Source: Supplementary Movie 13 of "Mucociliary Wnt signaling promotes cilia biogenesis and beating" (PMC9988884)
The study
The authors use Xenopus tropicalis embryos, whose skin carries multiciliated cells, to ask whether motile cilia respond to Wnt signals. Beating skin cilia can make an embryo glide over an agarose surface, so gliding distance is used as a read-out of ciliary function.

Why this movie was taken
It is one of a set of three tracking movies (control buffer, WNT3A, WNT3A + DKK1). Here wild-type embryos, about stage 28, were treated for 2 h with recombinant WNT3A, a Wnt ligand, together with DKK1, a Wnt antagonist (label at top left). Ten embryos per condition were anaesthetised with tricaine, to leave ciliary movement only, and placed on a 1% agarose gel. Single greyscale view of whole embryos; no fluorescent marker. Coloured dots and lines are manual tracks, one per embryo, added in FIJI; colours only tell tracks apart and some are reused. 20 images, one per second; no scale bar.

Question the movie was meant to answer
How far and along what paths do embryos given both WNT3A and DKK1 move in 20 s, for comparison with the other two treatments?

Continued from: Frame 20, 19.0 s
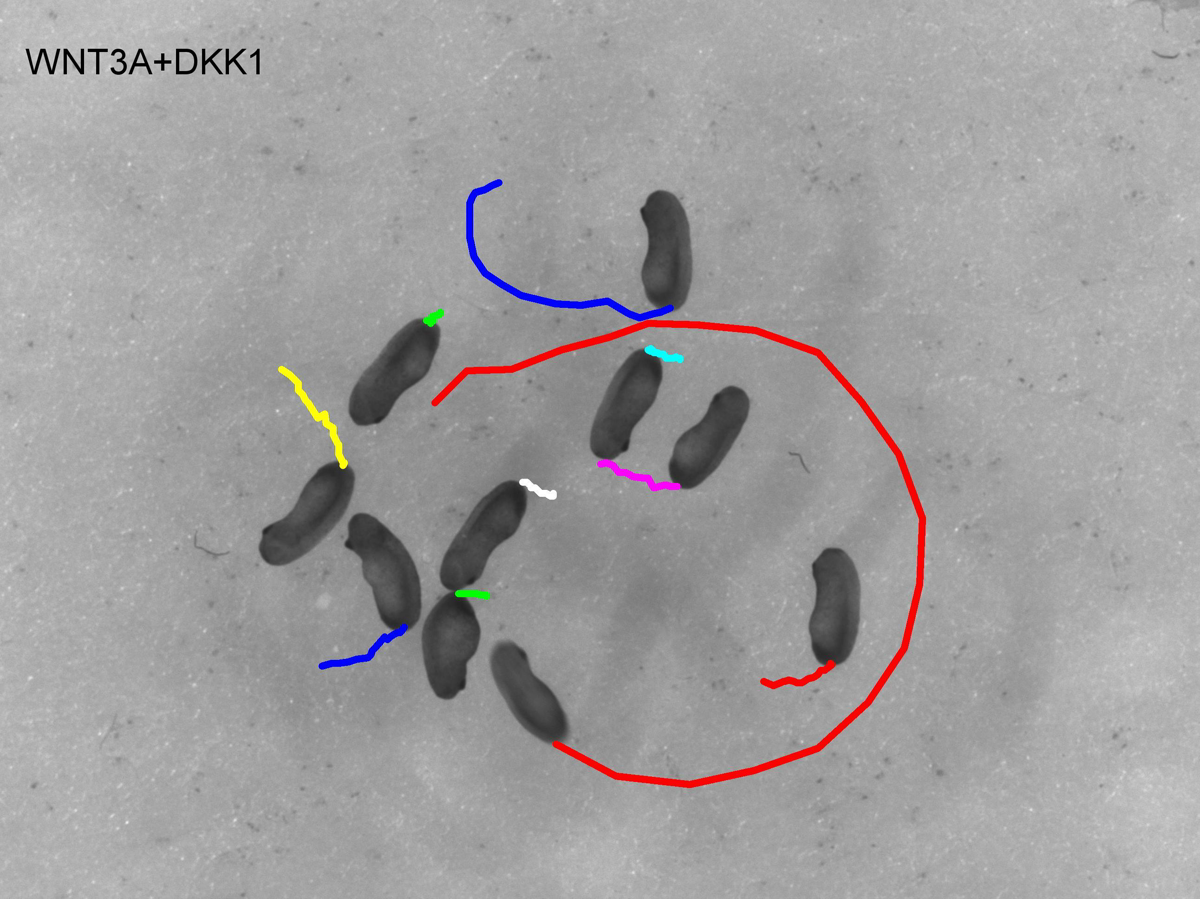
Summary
In *Xenopus* embryos generally, multiciliated skin cells beat polarised cilia that drive fluid tailward, pushing the embryo headfirst. With muscle silenced by tricaine, gliding reports the summed thrust against drag and surface contact. Individual cilia are not resolved here, so beating is inferred. Movement along separate body axes, without visible flexing, argues against muscle or a shared current as the main motor, although drifting debris shows the water is not still.

After WNT3A plus DKK1, the ten embryos performed very unequally. One glided throughout: it was deflected along a neighbour until about 5 s, sped up from about 6 to 8 s, then held slightly more than half a body length per second while circling ventrally until 19 s. The uppermost embryo moved best from about 6 to 14 s, then lost forward motion but kept pivoting. The other eight crept or pivoted, mostly more slowly later, and some had almost stopped by 12–15 s; firmer contact with the gel or settling water could explain that slowing. Cilia can therefore probably propel embryos after this treatment, but thrust, friction or both differ greatly among siblings.

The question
This movie answers the descriptive question clearly. Comparing 0 and 19 s, the fast embryo's track covers a little over nine and a half body lengths around most of a loop, ending only about three from its start. The uppermost follows a hooked arc of about two and a half. The remaining eight cover roughly a tenth to one body length, on short, slightly bent paths. The 6, 12 and 15 s frames show the arcs forming. Distances are relative, as there is no scale bar, and the tracks, probably on tails, include pivoting.

The comparison needs the paired movies. There, seven of ten WNT3A embryos cover more than two body lengths, against two of ten in control buffer and two of ten here. Median tracks are about three, one and a quarter, and three-quarters of a body length. This is the pattern expected if DKK1 blocks a WNT3A effect through LRP5/6, but it is one movie of ten embryos per treatment, some control embryos are strongly curled, and gliding alone does not report signalling.

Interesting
First, nine embryos rotate toward the cement gland side, clockwise or counterclockwise depending on which flank probably lies down; the tenth barely moves or turns. Fast gliders in the control and WNT3A movies also circle toward their concave side, so the turn does not need this treatment. Its cause could be body curvature or a dorsal–ventral thrust difference. Bead-flow mapping, and turning an embryo onto its other flank, would test this: the turn should reverse on the gel yet stay ventral.

Second, the uppermost embryo keeps turning at nearly the same rate after forward travel fades, clearest from 15 to 19 s. Torque and net thrust may separate when contact or local beating changes. I am confident of the motion, not the mechanism. High-speed ciliary imaging with side views of gel contact could distinguish these.

Third, one embryo supplies more than half the total travel. Surface contact, mucus, ciliated-cell number or uneven treatment response could explain it; all are guesses. The control movie also has one dominant glider, so such an outlier need not mean DKK1 failed in that embryo. Repeated trials of the same embryos, then ciliary counts, beat-frequency measurements and a Wnt reporter, would show whether its speed is intrinsic.

